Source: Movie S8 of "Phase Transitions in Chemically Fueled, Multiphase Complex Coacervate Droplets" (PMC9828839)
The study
The authors make cell-free droplets from a short peptide and the polyanions polystyrene sulfonate (pSS) and poly-U RNA (pU). A carbodiimide fuel temporarily converts the peptide to an activated form that binds the polyanions; this form hydrolyses back with a half-life of about 45 s. They study how this cycle controls droplet organisation.

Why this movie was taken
As a control without pU, at the lower fuel dose (15 mM), to compare with 50 mM. Confocal microscopy; red is Cy5-labelled pSS. There are no cells. One panel, printed clock 12.00 to 24.00 min, presumably after fuel addition; 76 frames, about 9.6 s apart if evenly spaced. Scale bar 5 µm.

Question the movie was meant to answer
How do the size, number and internal appearance of the pSS droplets behave over this period?

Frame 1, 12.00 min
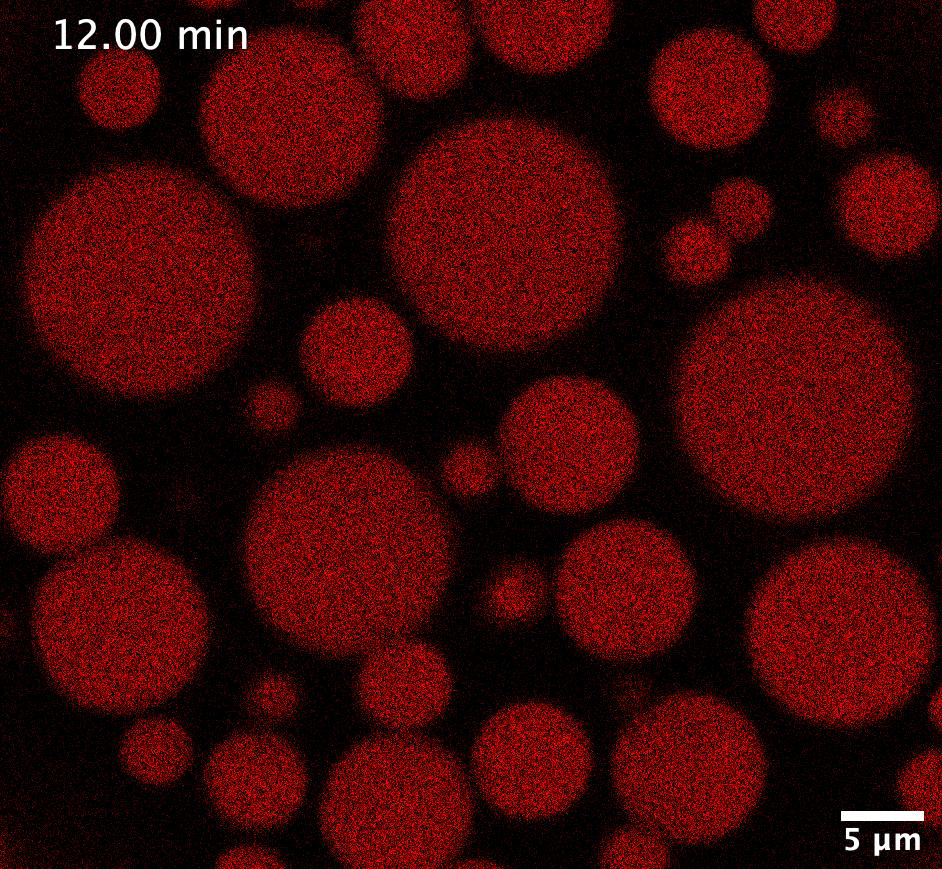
This is a cell-free mimic of a membraneless organelle, a complex coacervate in which a short peptide condenses with the polyanion polystyrene sulfonate (pSS). Carbodiimide fuel temporarily activates the peptide, probably by turning its acidic end into an anhydride, as in closely related peptide–pSS droplets, where the peptide's charge rises to +3 and it bridges pSS chains [PMC9400878]. Water reverses the activation with a half-life of about 45 s, so droplets that depend on activated peptide need continual reactivation. Without RNA, the movie tests how a single pSS phase behaves at low fuel.

At 12 min the condensed phase is well developed. Cy5-pSS is concentrated in round droplets up to about 14 µm across, filling roughly half of this plane, while the surrounding solution is nearly dark. The round outlines suggest liquid shaped by surface tension, and the wide size range is consistent with earlier coalescence. Interiors are uniform apart from pixel noise, with no vacuoles or subphases. Some neighbours appear to touch without merging; they may simply lie at different heights.

Sixteen half-lives would leave almost no activated peptide from an initial pulse, so either fuel still remains or unactivated peptide holds pSS well enough. One frame cannot decide. Droplets of about 6–8 µm have the sharpest edges, while the largest and the smallest are softer, as if all rest on a common floor and this section cuts each at a different latitude. Widths of the largest are then underestimates, and their slight dimness could be optical.

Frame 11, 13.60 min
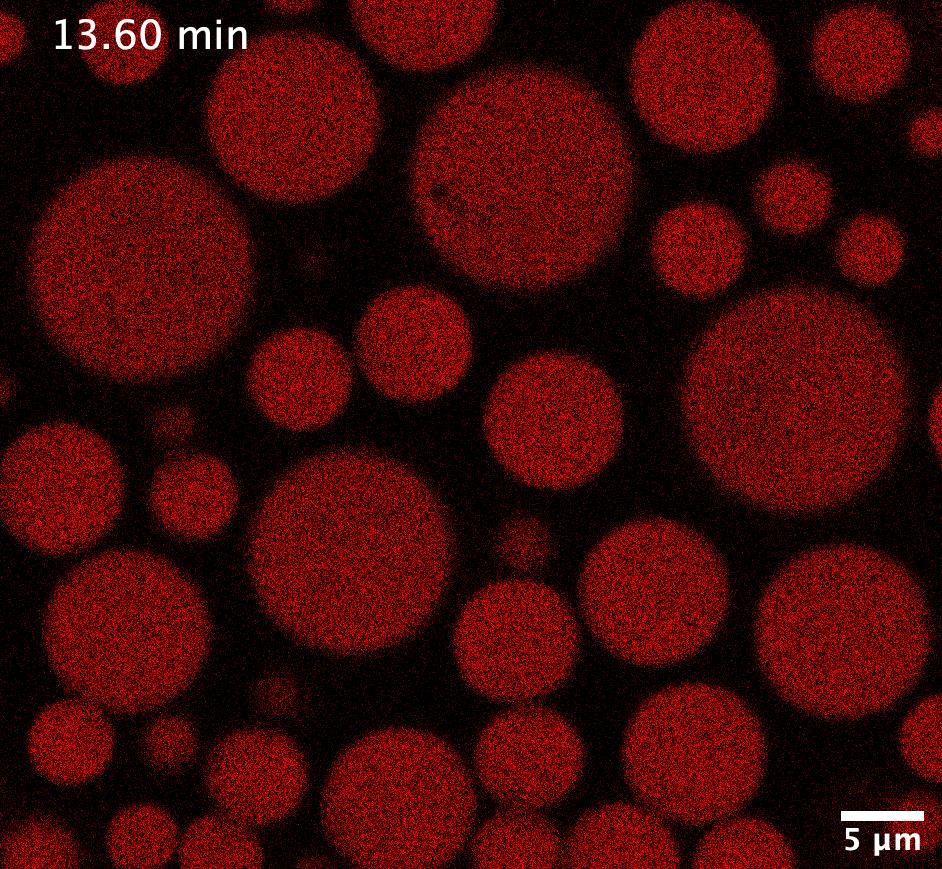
The pSS phase is still liquid and still coarsening, but droplets have begun to lose volume. Two small neighbours that were touching at 12 min are replaced within about 10 s by a single round droplet, as expected if they fused and surface tension quickly rounded the product. The product, about 6.2 µm across, holds more than twice the volume suggested by the two visible sections of 3.5 and 3.9 µm, so much of both partners probably lay outside this plane. Other small droplets appear or grow as they come into focus, probably by settling, so their number in this plane is not a reliable count.

The largest droplets narrow by roughly 2 to 6% in diameter without losing their round outlines. Probably activated peptide is hydrolysing faster than the fading fuel replaces it, so the condensate releases peptide and some pSS; a small focus shift could give a similar trend.

One of the largest droplets now has a small dark spot off-centre, visible from about 13.3 min, which suggests the first pSS-poor vacuole. Vacuoles could form where peptide lost deep inside cannot be replenished quickly enough from outside, a limitation that should be worst in big droplets; in related peptide–pSS droplets the larger ones do hollow out sooner as fuel runs low [PMC10582082].

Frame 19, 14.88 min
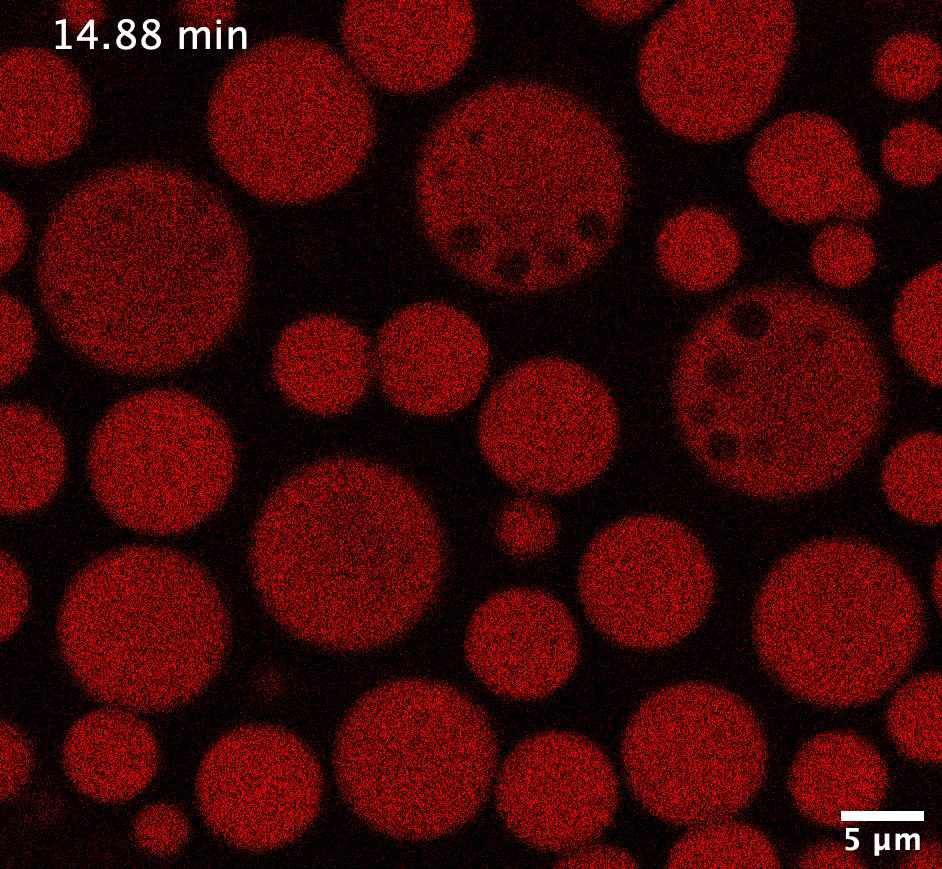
The two largest pSS droplets are now phase-separating internally: after a single vacuole in one of them at 13.6 min, each holds several, the biggest about 2 µm across. The vacuoles appear small and grow over tens of seconds, as expected if pSS-poor solution demixes from a condensate losing activated peptide. A third large droplet shows only faint spots and smaller ones stay uniform, which supports a size limit set by peptide diffusing in from outside before it hydrolyses. Most visible vacuoles arise near the rim rather than in the middle. That does not fit a simple emptying of the deep core, but the softer edges of the largest droplets suggest this section misses their widest plane, so the true core may not be in view.

The largest droplets narrow by another 5 to 7%, consistent with continued net loss of material. The condensate is nevertheless still fluid: a fused droplet is lopsided at 14.40 min and round about 10 s later, and two touching neighbours become one between 14.72 and 14.88 min. Coalescence therefore enlarges some droplets while dissolution shrinks others.

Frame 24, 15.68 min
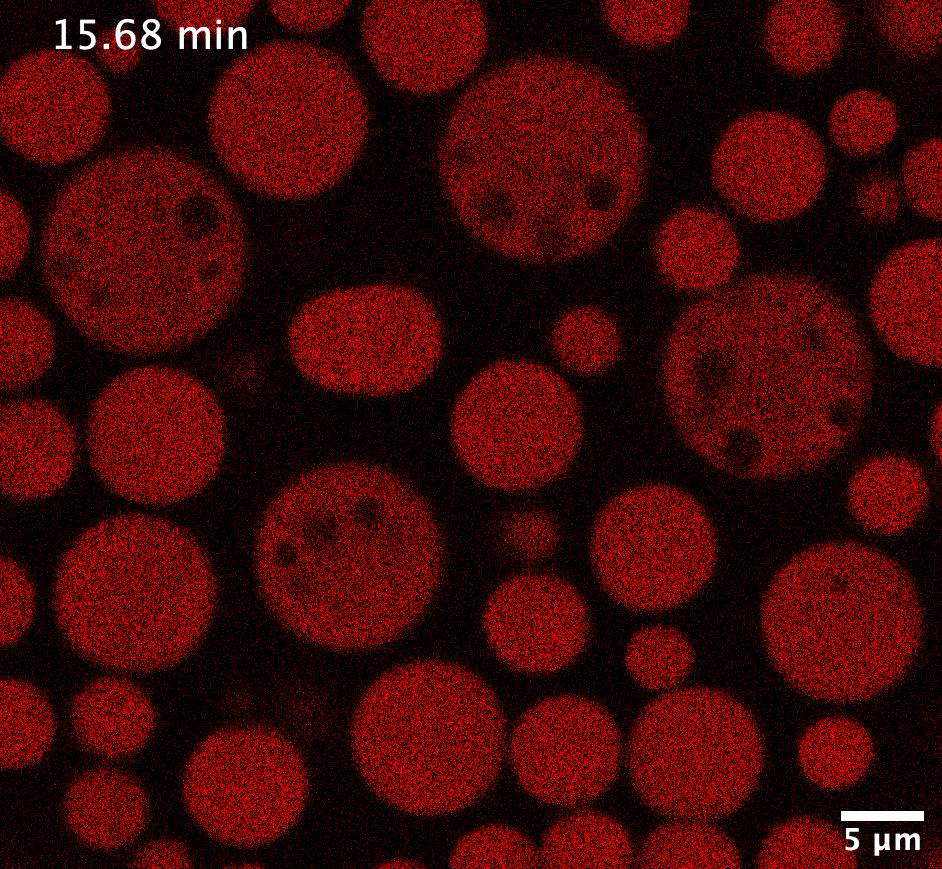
Vacuole formation is spreading down the size scale. The roughly 12.5 and 11.5 µm droplets that were nearly uniform now hold several pSS-poor vacuoles, and a droplet near 10 µm shows a first faint spot, while most smaller ones stay uniform. This order of onset supports the diffusion-limited resupply idea.

Uniform droplets narrow by about 4 to 9% in diameter, but the most vacuolated ones by only about 1 to 2%. Probably part of the solution released as their condensate contracts stays trapped as vacuoles, so outer diameter now underestimates how much condensate they lose.

In the large droplet on the right, vacuoles multiply to about seven by 15.52 min; by 15.68 min several, including a large one at the rim, are gone. They may have merged, burst outward or moved out of the optical plane.

The medium-sized touching pair finally fuses within about 10 s, leaving a still-elongated droplet, so the condensate remains liquid and contact alone does not guarantee prompt fusion.

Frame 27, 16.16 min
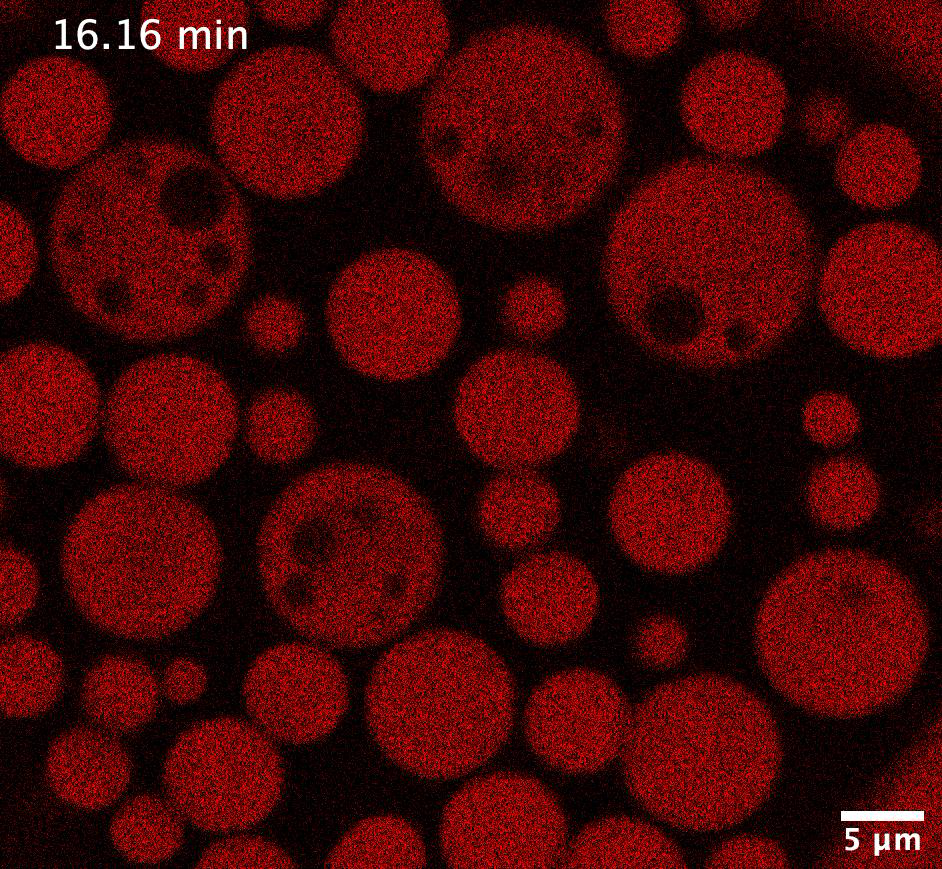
Vacuoles are now coarsening inside the largest pSS droplets. In the left-hand one, a vacuole near the rim grows from about 2.5 to 4 µm while several smaller ones sharpen beside it, yet the droplet narrows only 1 to 2%. Uniform droplets narrow by roughly 2 to 6%, which supports the idea that vacuoles hold released solution inside and mask condensate loss.

Coalescence continues. The elongated droplet becomes round within about 10 s, so the condensate flows readily at this scale. Two touching droplets near the lower right become one of about 9.5 µm, close to the size expected from their summed volumes.

The large right-hand droplet apparently absorbs a small neighbour and jumps about 6 µm in 10 s, ending where that neighbour was. A partner as small as its visible section should have moved it by less than 1 µm, so the partner was probably larger out of plane, or released vacuole contents pushed the droplet; expelled vacuoles are known to propel coacervates [PMC10582082]. Its scattered vacuoles give way to one of 3.5–4 µm plus a smaller one, either merged by the flow or rotated into view. Other droplets also shift about twice as far as usual in this step, and diffuse pSS signal rises at the field corners, so a large condensate outside the section may be stirring them. Most droplets below about 10 µm still lack vacuoles.

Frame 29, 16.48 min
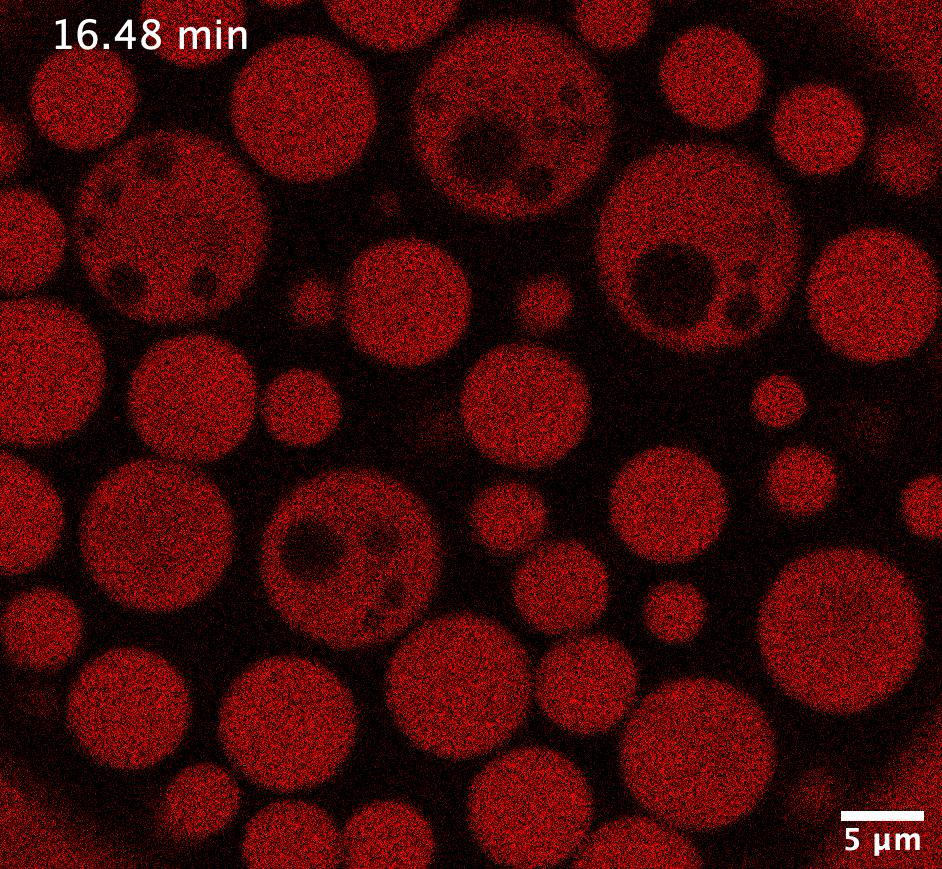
The vacuoles are now large enough for their loss to be obvious, though not yet its route. In the left-hand large droplet, the 4 µm rim vacuole persists at 16.32 min and is gone by 16.48 min, along with a small neighbour. Five other vacuoles keep roughly their arrangement, so wholesale rotation is unlikely and rupture through the thin film beside it is possible. The droplet narrows by about 3% over the interval, but at the same pace of roughly 0.2 µm per 10 s before, during and after the loss, without the extra 0.15–0.2 µm step that expulsion should add. Drift out of the plane, or slower draining, therefore cannot be excluded, and the steady narrowing shows the condensate itself contracting.

Elsewhere vacuoles grow: the right-hand droplet's main one widens to about 5.3 µm, and two other large droplets now each have one near 4 µm. Those three narrow only 1 to 3%, consistent with trapped solution.

Fusion still wins locally. Two droplets form a dumbbell, then a round, vacuole-free 8.3 µm droplet within about 10 s, while three small ones nearby apparently become one. Two larger droplets show diffuse dimmer interiors, either early pSS depletion or vacuoles outside the optical plane.

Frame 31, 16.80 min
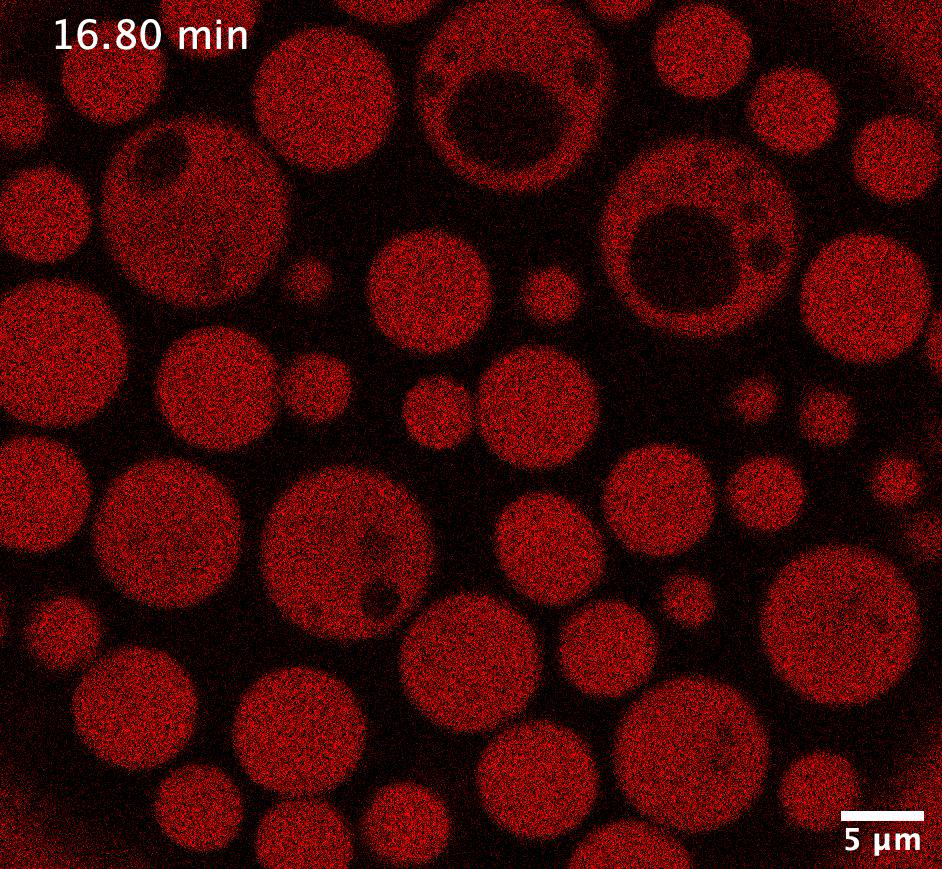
The two largest droplets near the top are now collecting released solution into one dominant vacuole each, leaving thick-walled condensate shells. The main vacuole in the uppermost droplet widens from about 4.3 to 7 µm in 20 s, and its right-hand neighbour's from 5.3 to 6.7 µm. Small vacuoles seen here hold too little volume to supply this growth by merging, so continued demixing, or merging outside the plane, probably contributes. The uppermost vacuole also sharpens, so the section may now cut nearer its equator.

Loss also continues: two other large droplets show fewer vacuoles and narrow by about 2 to 3%. The former 4 µm vacuole in the lower of these shrinks before disappearing, which suggests movement out of the plane or gradual draining rather than abrupt rupture.

Two droplets of roughly 9 to 10 µm develop faint internal spots, extending onset to smaller sizes. Smaller droplets remain uniform and liquid; one touching pair fuses into a slightly elongated 6.5 to 7 µm droplet, matching their combined volume.

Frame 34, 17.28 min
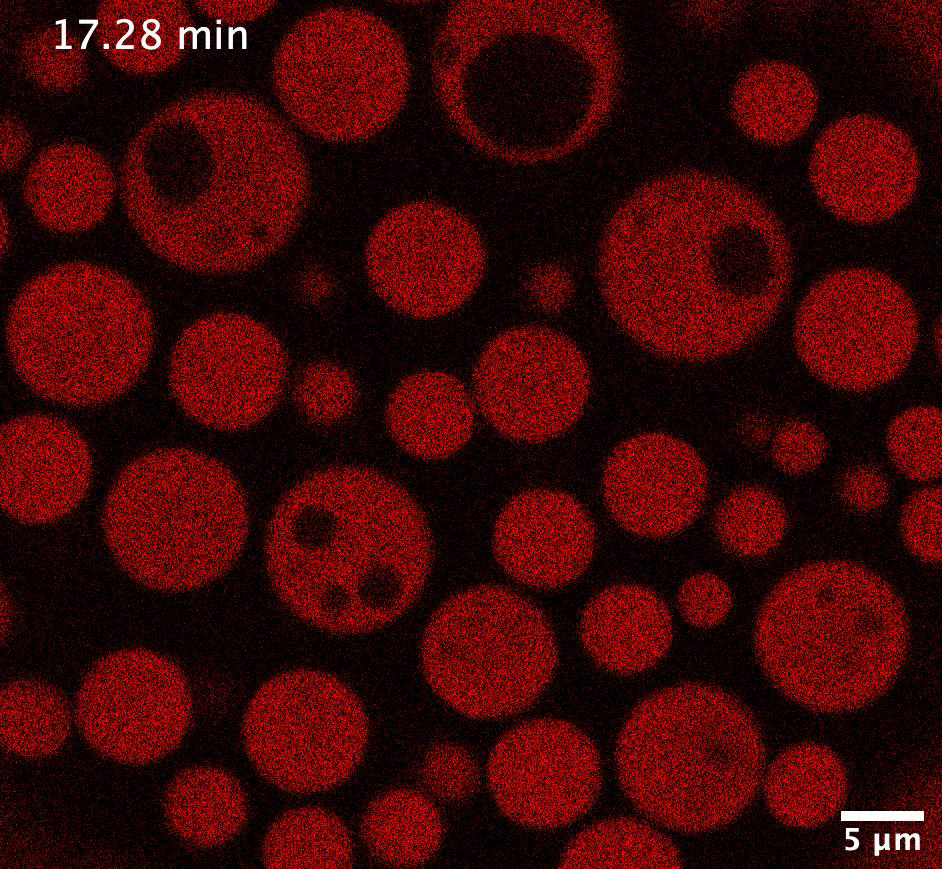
The large pSS droplets are filling and emptying vacuoles out of step with each other. In the right-hand one, the main vacuole reaches nearly 7 µm by 17.12 min and is gone by 17.28 min, leaving a single 4 µm vacuole near the rim. Expelling that much solution should narrow the droplet by about 7%, yet it narrows by only about 2%, no faster than before. Simple expulsion is therefore not shown: the droplet may have turned or moved so that a different section is in view, or it may have refilled its volume by absorbing a nearby 5.7 µm droplet that vanishes at the same time.

The uppermost droplet's main vacuole widens to about 8 µm while its small satellites fade, suggesting that they merge into it. The left-hand droplet's vacuole grows from about 3.5 to nearly 5 µm while its outer diameter falls only about 3%, so condensate is being lost faster than the outline suggests. The lower central droplet gains vacuoles again, so its earlier clearing did not end demixing there.

Uniform droplets narrow by roughly 3 to 8%, consistent with continuing net loss of condensate.

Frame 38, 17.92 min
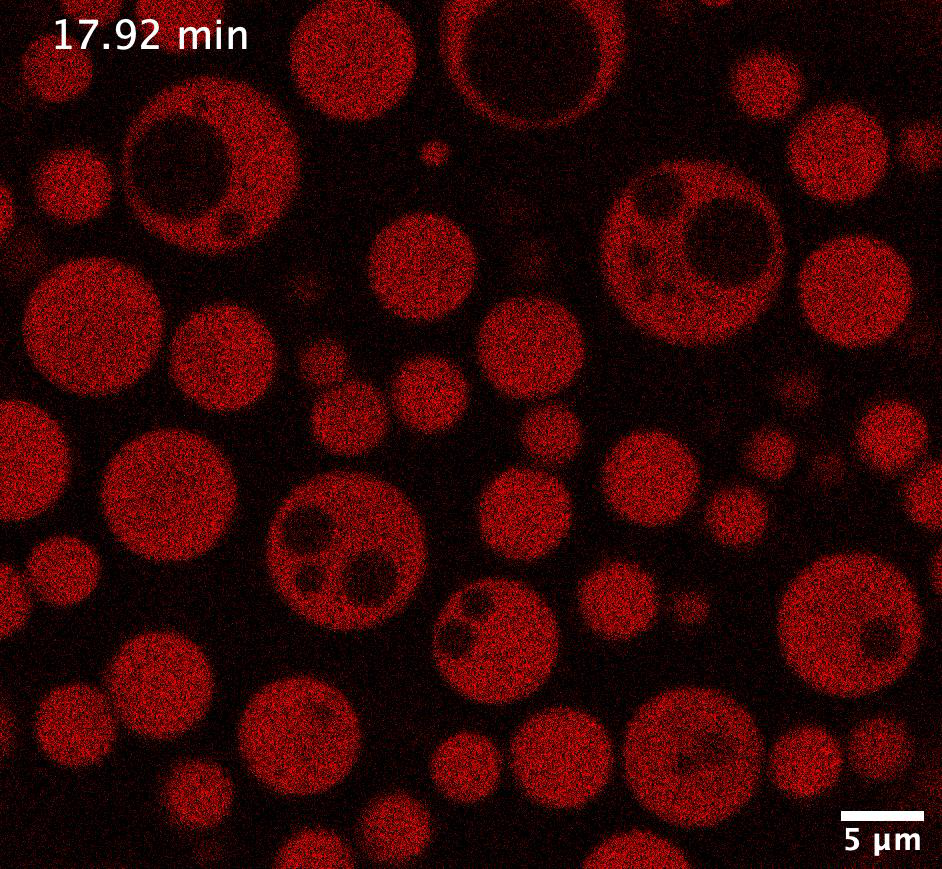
The pSS droplets are dissolving and demixing internally at once. In the left-hand large droplet the vacuole widens from about 5 to 6.5 µm as the droplet narrows by about 3%. In the right-hand one, the remaining vacuole grows to about 5.4 µm and several new ones appear from 17.44 min, so vacuole loss did not end demixing there.

Onset reaches smaller droplets: one of about 8 µm gains two vacuoles near its rim, and a 7.5 µm one a faint spot. Yet an 8.5-9 µm droplet stays uniform in this plane, so size is not a sharp threshold.

Smaller droplets narrow more, not just in proportion: about 0.8–0.9 µm for those of 4.5–5.5 µm, 0.55–0.7 µm at 6–7.5 µm and 0.35–0.5 µm at 8.5–10 µm. Large vacuolated droplets therefore narrow less partly because they are large. If droplets rest on a floor, this section falls further from the equator of a small droplet as it shrinks and exaggerates its loss, so these widths cannot tell surface loss from loss throughout the bulk. In related pSS droplets, volume decays exponentially at close to the rate of peptide deactivation [PMC9400878].

Near the right edge a small droplet vanishes beside a neighbour that is elongated at 17.44 min and round by 17.60 min, probably fusion in a still-fluid condensate.

